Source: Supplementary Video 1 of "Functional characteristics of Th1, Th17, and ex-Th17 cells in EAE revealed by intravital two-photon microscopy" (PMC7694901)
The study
The authors differentiate myelin (MOG)-specific mouse T helper cells in culture, transfer them into Rag2-/- mice to induce experimental autoimmune encephalomyelitis (EAE, a multiple sclerosis model), and film the cells in the inflamed central nervous system (CNS) of living mice.

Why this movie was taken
It is one of three example movies, one per T cell type. Here the transferred cells are Th17-skewed 2d2.RFP cells, which the authors label ex-Th17, a definition based on interferon-gamma measured by flow cytometry, not on anything in the image. All transferred cells carry red fluorescent protein constitutively, so red marks the cells and not cytokine production; nothing else is labelled. Single panel: a 3D two-photon volume in a gridded box, smoothed and cropped in Imaris. The original stack was 300 x 300 x 72 µm. The exact CNS region is not stated. Scale bar 50 µm; the printed clock (h:min:s) runs from 0 to about 19 min 57 s.

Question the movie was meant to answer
How do these T cells behave within the inflamed CNS tissue over about 20 min, and do they move?

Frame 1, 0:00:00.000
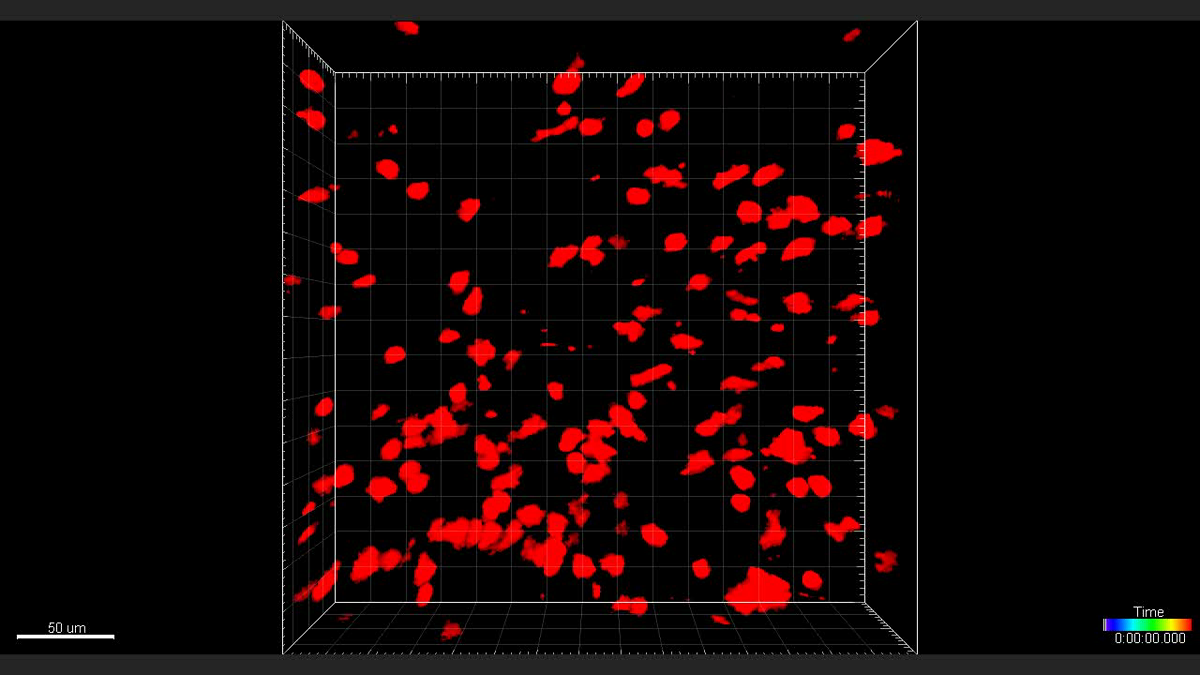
These are MOG-specific, Th17-skewed T cells that have invaded the CNS of a mouse with EAE. The Rag2-/- host makes no T or B cells of its own, so the transferred cells supply the T cell response. From other EAE work, such cells cross inflamed vessels, crawl through tissue by actin-driven amoeboid movement, and slow or stop when their receptor recognises myelin peptide on MHC class II of local antigen-presenting cells. That contact reactivates them to release cytokines. The movie probes the balance between searching and stopping. RFP reports only cell identity; partners, vessels, myelin and interferon-gamma are all unseen.

At time zero the tissue is already heavily infiltrated, with on the order of a hundred T cells, so entry is well established. Many are compact, roughly 10 µm bodies, as expected of rounded lymphocytes; others are stretched to about 20 µm, a shape typical of polarised, crawling cells, though squeezing between tissue fibres could also produce it. The cells are unevenly spread: some stand alone, while others crowd into groups and larger masses, probably several cells touching or overlapping in depth. Such groups could reflect perivascular cuffs or shared antigen-presenting partners, but neither is labelled. Shape alone cannot establish motility; the coming frames must test it.

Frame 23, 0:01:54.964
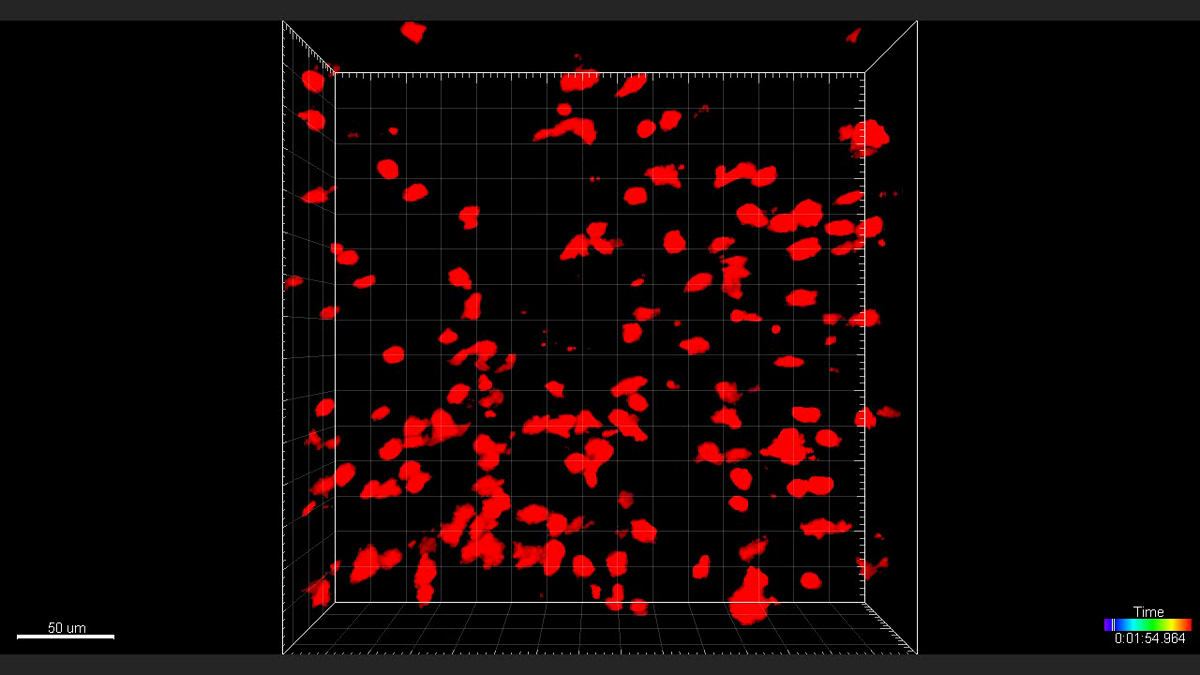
The T cells are mixed in behaviour: some crawl while many hold position. Isolated rounded cells stay almost where they were, often with only small outline changes, so bulk tissue drift cannot explain their neighbours' movement. Next to them, a few cells shift by roughly a body length. One elongated cell appears to drop about 10–15 µm and change outline, which would be some 5–7 µm/min if it is the same cell. That pace fits actin-driven amoeboid crawling reported for T cells in other EAE work, with the cell pushing protrusions forward and contracting its rear.

Crowded groups rearrange too: the central cluster loosens and spreads sideways, and two neighbouring cells stretch until they touch or overlap in depth. So at least some groups are not rigid clumps. The stationary cells may be engaged with antigen-presenting cells, but could equally be confined or pausing; two minutes is too short to tell. Some elongated cells barely advance, so stretched shape alone does not predict travel.

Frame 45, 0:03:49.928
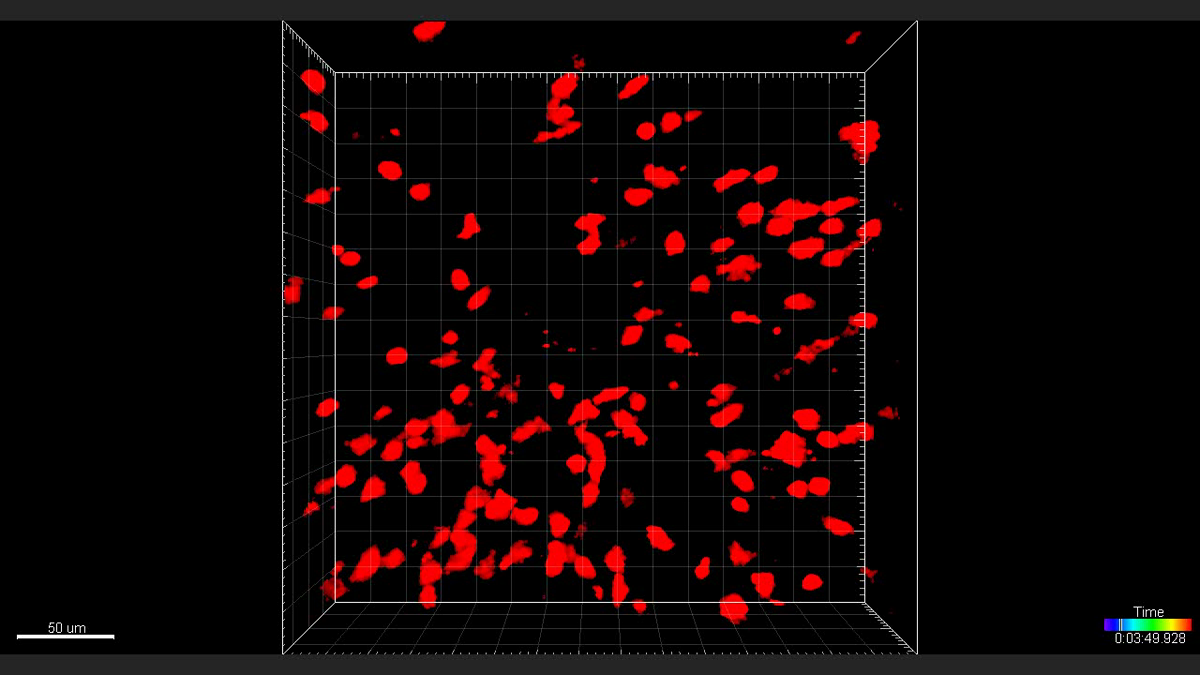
The T cells keep splitting into searchers and stay-put cells, and the contacts between them prove short-lived. The large mass at the lower edge of the volume comes apart within the first minute, with at least one cell moving clear, so it was several cells, not one giant one. In the central cluster, a row of cells breaks up and separate bodies line up into a curved file about 40 µm long. Because distinct bodies preceded it, this is probably several crawling cells end to end, perhaps guided by an unseen vessel, fibre or chemokine cue, though overlap in depth could contribute.

Some lone cells advance about 9 µm, near 5 µm/min, and one covers more than half of that in the first minute, consistent with stop-and-go crawling. Meanwhile, many rounded cells and one large, irregular body nearby barely shift. Nearly four minutes in place makes sustained arrest more plausible, but antigen contact remains unproven.

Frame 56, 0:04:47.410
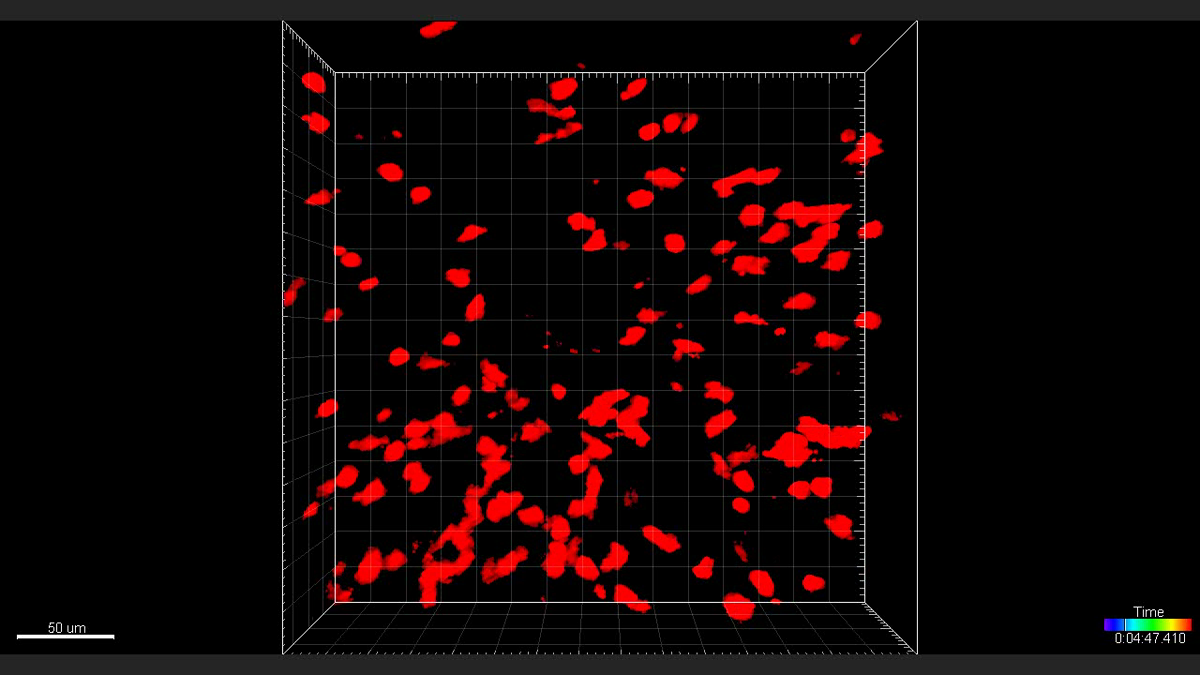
The T cells keep exchanging neighbours, so their contacts form and dissolve within about a minute. The curved file comes apart into an upper body and a lower strand, which supports the reading that it was several cells and not one long cell. The upper piece now touches the rounded cell beside it, while the cells above the file close into a tighter cluster. Two cells that lay end to end at the upper right now form a continuous band about 33 µm long, either touching or overlapping in depth.

Other cells change shape more than position: one upright cell turns sideways with little net travel, as a crawling lymphocyte might when it re-polarises or probes its surroundings. The large irregular body and a nearby rounded pair hold their places, now for almost five minutes, even as cells beside the body join into a band. Local confinement or adhesion, perhaps antigen-driven, probably holds some cells, since their neighbours remain mobile. The volume updates only about once a minute, so brief excursions are missed.

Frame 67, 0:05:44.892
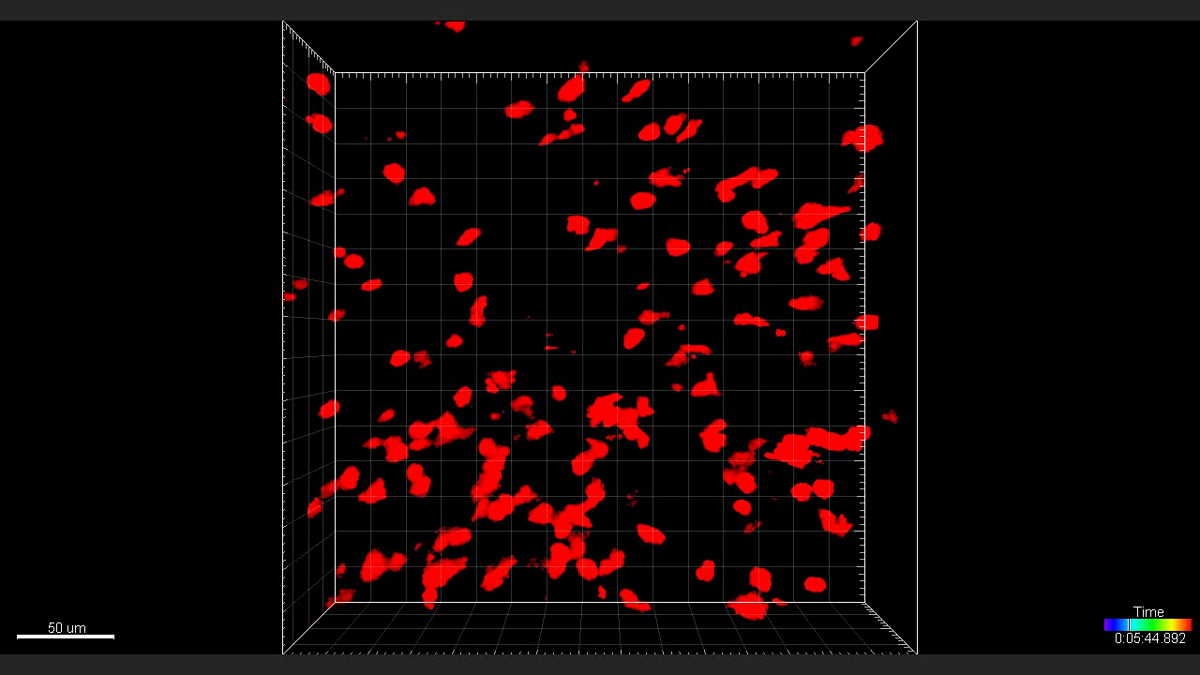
The T cells keep regrouping, and the lower tissue shows that the chains they form are temporary. The branched string near the lower left breaks into a short column and separate bodies below it, while the lower strand of the former file shortens, shifts downward and joins cells beside it. Its upper piece fuses in outline with its rounded neighbour, and the two halves of the central cluster close up again. Cells therefore both leave and join groups, as expected if they crawl through a shared space, perhaps around a vessel or antigen-presenting cells.

Nearby, two stacked cells move apart, widening their centre spacing from about 16 to 25 µm. Near the top, a stretched cell seems to round up about 12–14 µm away, fast crawling if it is the same cell. The large irregular body and the rounded pair still hold position after nearly six minutes. This strengthens the case for sustained local arrest, though not for antigen as its cause.

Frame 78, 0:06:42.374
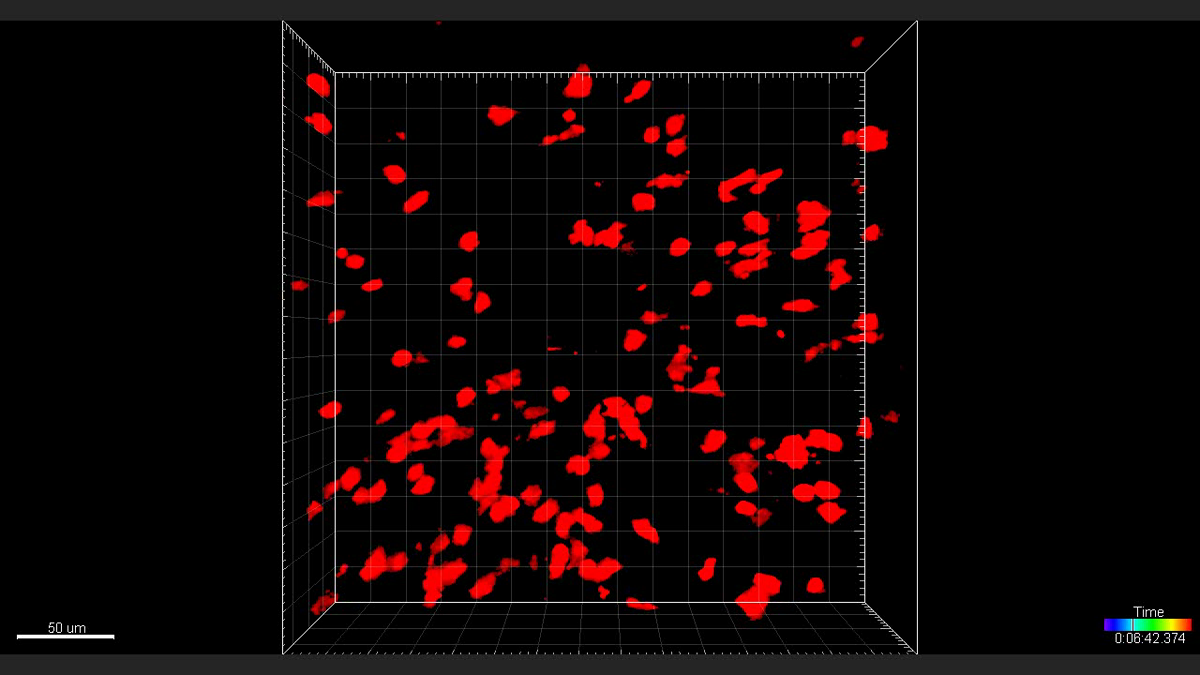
The T cells keep loosening and remaking their groups, with protrusions drawn in as often as extended. The central cluster opens into an arch around an empty gap, and a rounded cell comes free at its side. The branched group below it also separates into distinct bodies. The gap could be room around an unlabelled vessel or partner cell, but may simply be where a cell left. Elsewhere, two cells close up side by side and two at the bottom merge in outline, so dispersal is not general.

At the upper right, a cell with a long tapered extension becomes compact with little travel of its body, and a jagged cell lower down smooths its outline while shifting only about 3 µm. Both fit retraction during amoeboid shape cycling, although tilting in depth would look similar. Near the top, the cell that rounded up a minute ago keeps its heading and advances another 10 µm, away from the group it was touching. The large irregular body and the rounded pair still hold position at nearly seven minutes, while the band beside the body shortens and breaks, so local crowding alone is unlikely to pin them.

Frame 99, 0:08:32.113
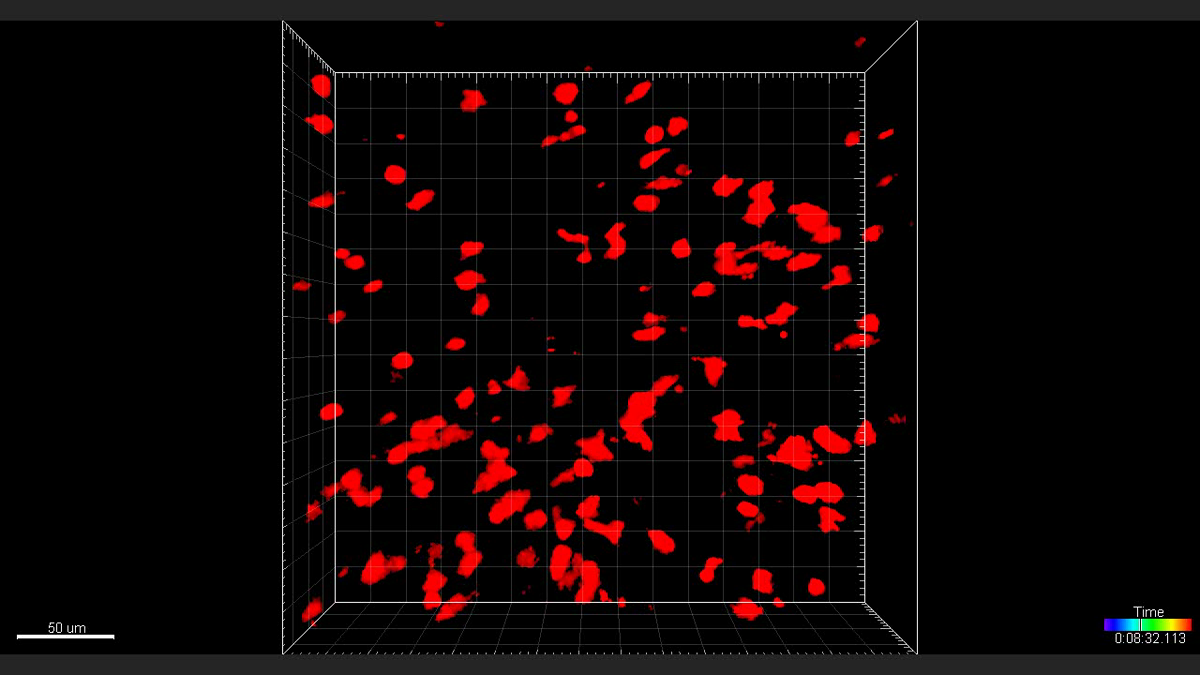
The T cells keep searching and regrouping while an arrested subset stays put. The central arch divides in the first minute: its left limb becomes a separate cell or cell group and drops about 10 µm, while the other limb meets a neighbour and forms an oblique band nearly 40 µm long, probably several cells touching or overlapping in depth. The gap has therefore not persisted as a fixed opening, which weakens the idea of a vessel or stationary partner inside it.

Near the top, a lone cell travels about 16 µm, or 8–9 µm/min, past still neighbours. Another, below the centre, barely moves and then covers about 7 µm in the next minute, consistent with stop-and-go amoeboid crawling. A pair in the upper centre parts, with one cell drawn into a thin hook ending in a bulb, perhaps squeezing through a narrow space. The large irregular body and rounded pair remain in place at 8.5 minutes. This prolonged arrest fits stable adhesion, perhaps antigen-driven, but physical trapping remains possible.

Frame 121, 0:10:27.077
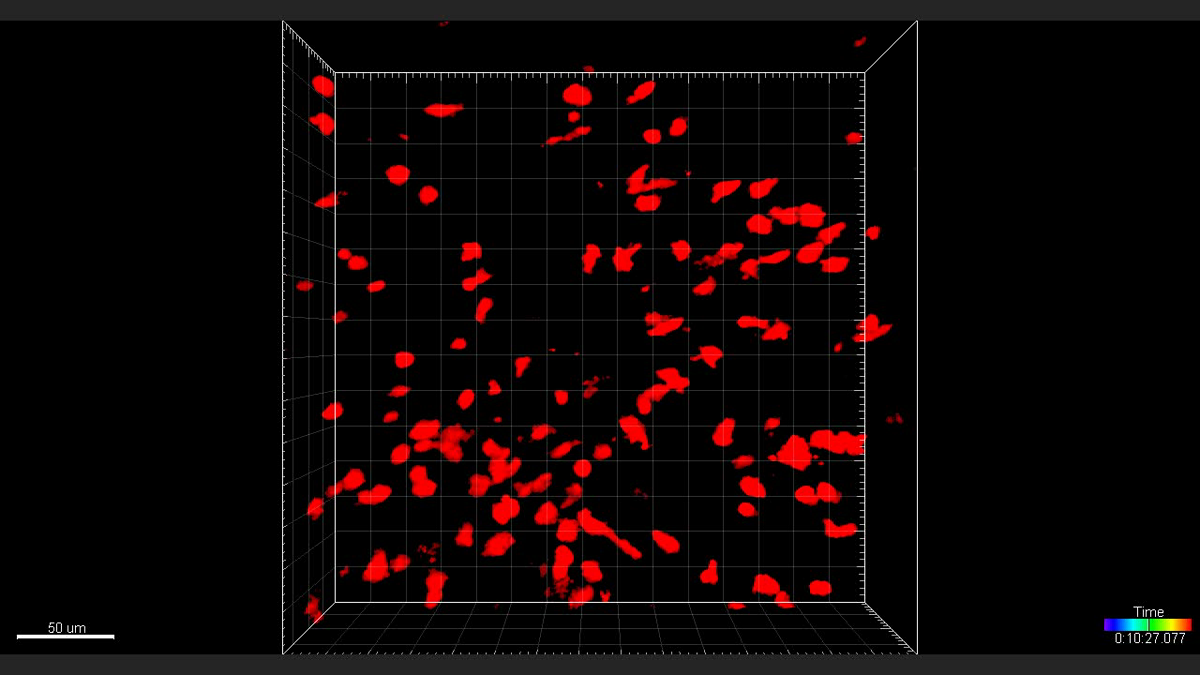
The T cells continue to crawl between temporary groups, and the oblique band near the centre now proves to be several cells. It first thins to a neck and then parts: the upper portion pulls away while a rounded body remains below. Just below, a star-shaped mass resolves into two bodies that end about 20 µm apart, while the round cell beside them stays put, so local tissue movement cannot explain the separation.

Near the top, the lone runner advances about 16 µm more, some 8–9 µm/min in both minutes, and stretches along its path. That steady run, on the same heading as before, fits polarised amoeboid crawling. The hooked cell gathers into its bulb end, consistent with its rear following through a narrow space. Low in the centre, a tapered strand lengthens to nearly 40 µm, either an extreme stretch or cells end to end.

The large irregular body and its rounded neighbours remain anchored past ten minutes, though the cells bordering them regroup; the restraint is selective, but its cause remains unlabelled.

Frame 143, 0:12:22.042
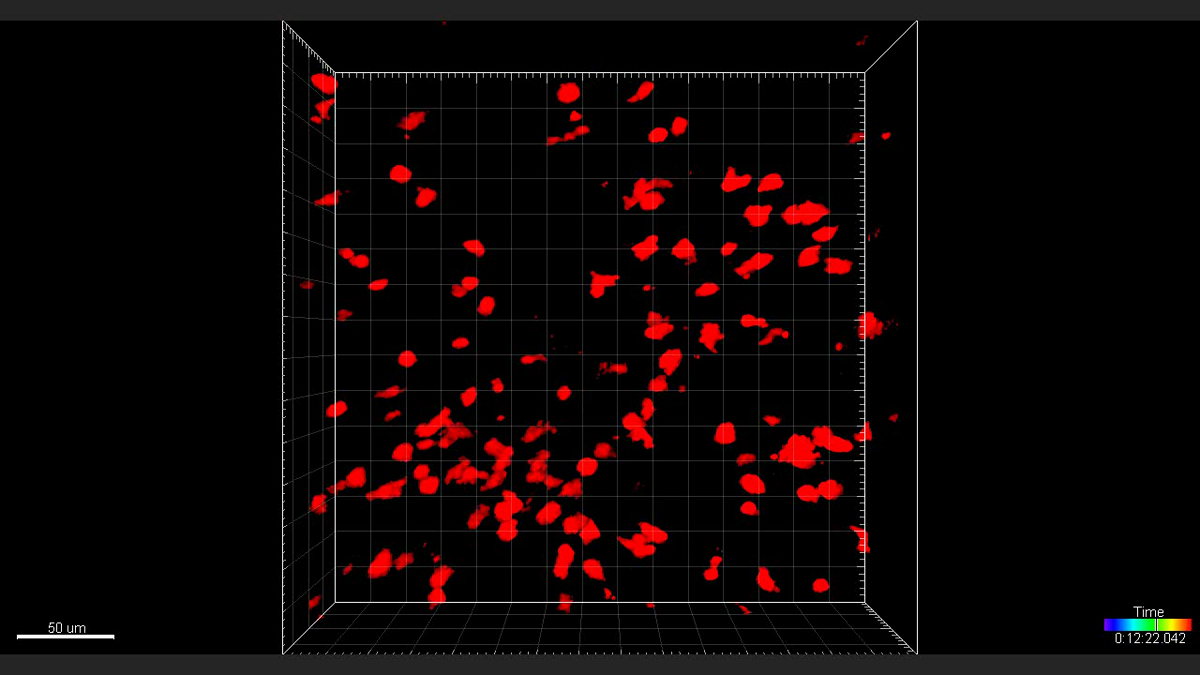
The T cells keep crawling and trading contacts, and the long strand low in the centre now looks like two cells end to end rather than one stretched cell. The strand first thins to a neck between two swellings, then parts: one body settles against a neighbour at its upper end and the other against a cell at its lower end. Division is unlikely, since no rounding-up came before the split.

Near the top, the lone runner travels about another 17 µm, or 8–10 µm/min. Such persistence, with little turning for more than six minutes, suggests sustained polarity. In the upper centre, two neighbours crawl apart, by about 14 and 12 µm, in different directions, so the displacement is neither drift nor a shared stream.

The lower-left crowd breaks into smaller, dimmer bodies, but not all of this is dispersal: visible cell area falls by about 12% across the tissue, and cells that never move shrink slightly too, so signal is being lost.

The large irregular body and rounded pair remain held past twelve minutes, while a cell to their left changes from elongated to round with little travel. Arrest and motility thus coexist within a few cell lengths, suggesting local control, perhaps by unseen antigen-presenting cells.

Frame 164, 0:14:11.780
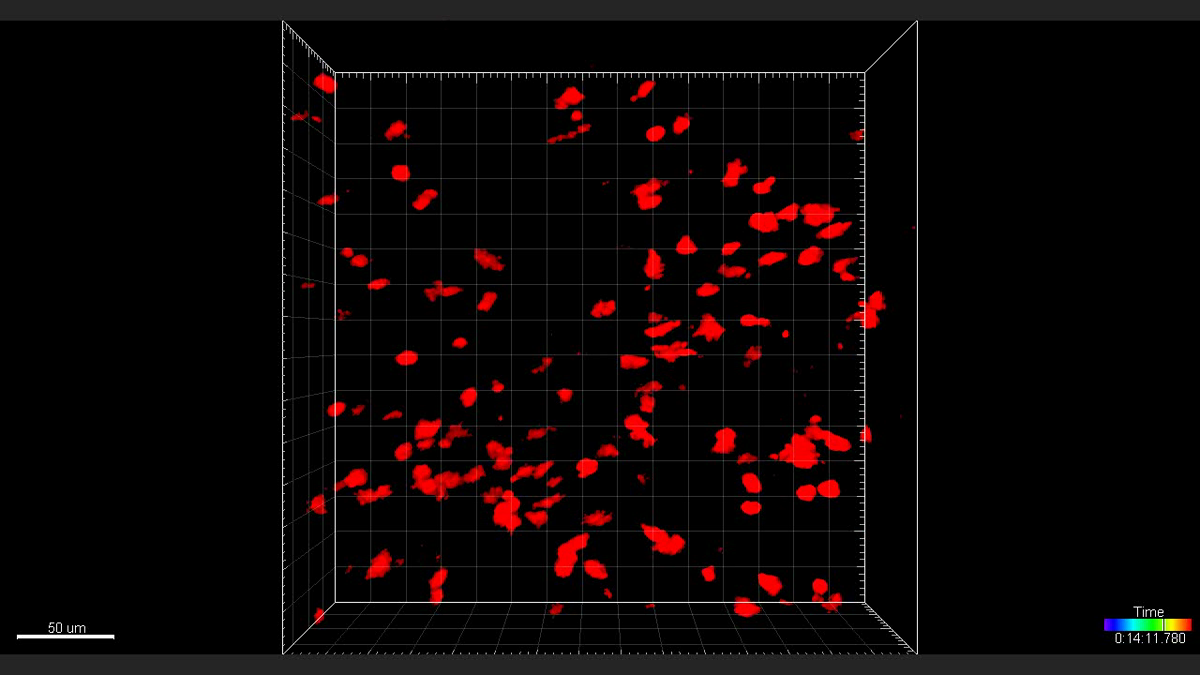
The T cells show stop-and-go crawling, while the arrested subset stays at its site. Near the top, the lone runner covers about 11 µm in the first minute and then hardly moves in the next. From 5:45 until this halt it went about 66 µm from its start along a nearly straight path, at roughly 9 µm/min, so even a long polarised run can end within a minute. In other EAE imaging, Th17 cells also move stop-and-go, averaging about 4 µm/min (PMC6813462), which makes this cell a fast one. It has no visible partner, so antigen, a pause or an obstacle could have stopped it.

In the upper centre, an angular cell shifts about 7 µm in each minute, gathers into a compact body and passes neighbours that stay put, as expected when protrusion is followed by rear retraction.

Lower down, a lobed group bends into a hook and then straightens into an oblique body, and beside it a cell stretches until it meets the upright cell below. These contacts may be brief encounters or overlap in depth. Several cells near the centre end up flattened sideways, but their ragged edges could reflect tissue motion during scanning rather than polarisation.

The large irregular body and rounded pair remain in place past fourteen minutes, supporting lasting adhesion or confinement. Antigen recognition remains only one possible cause.

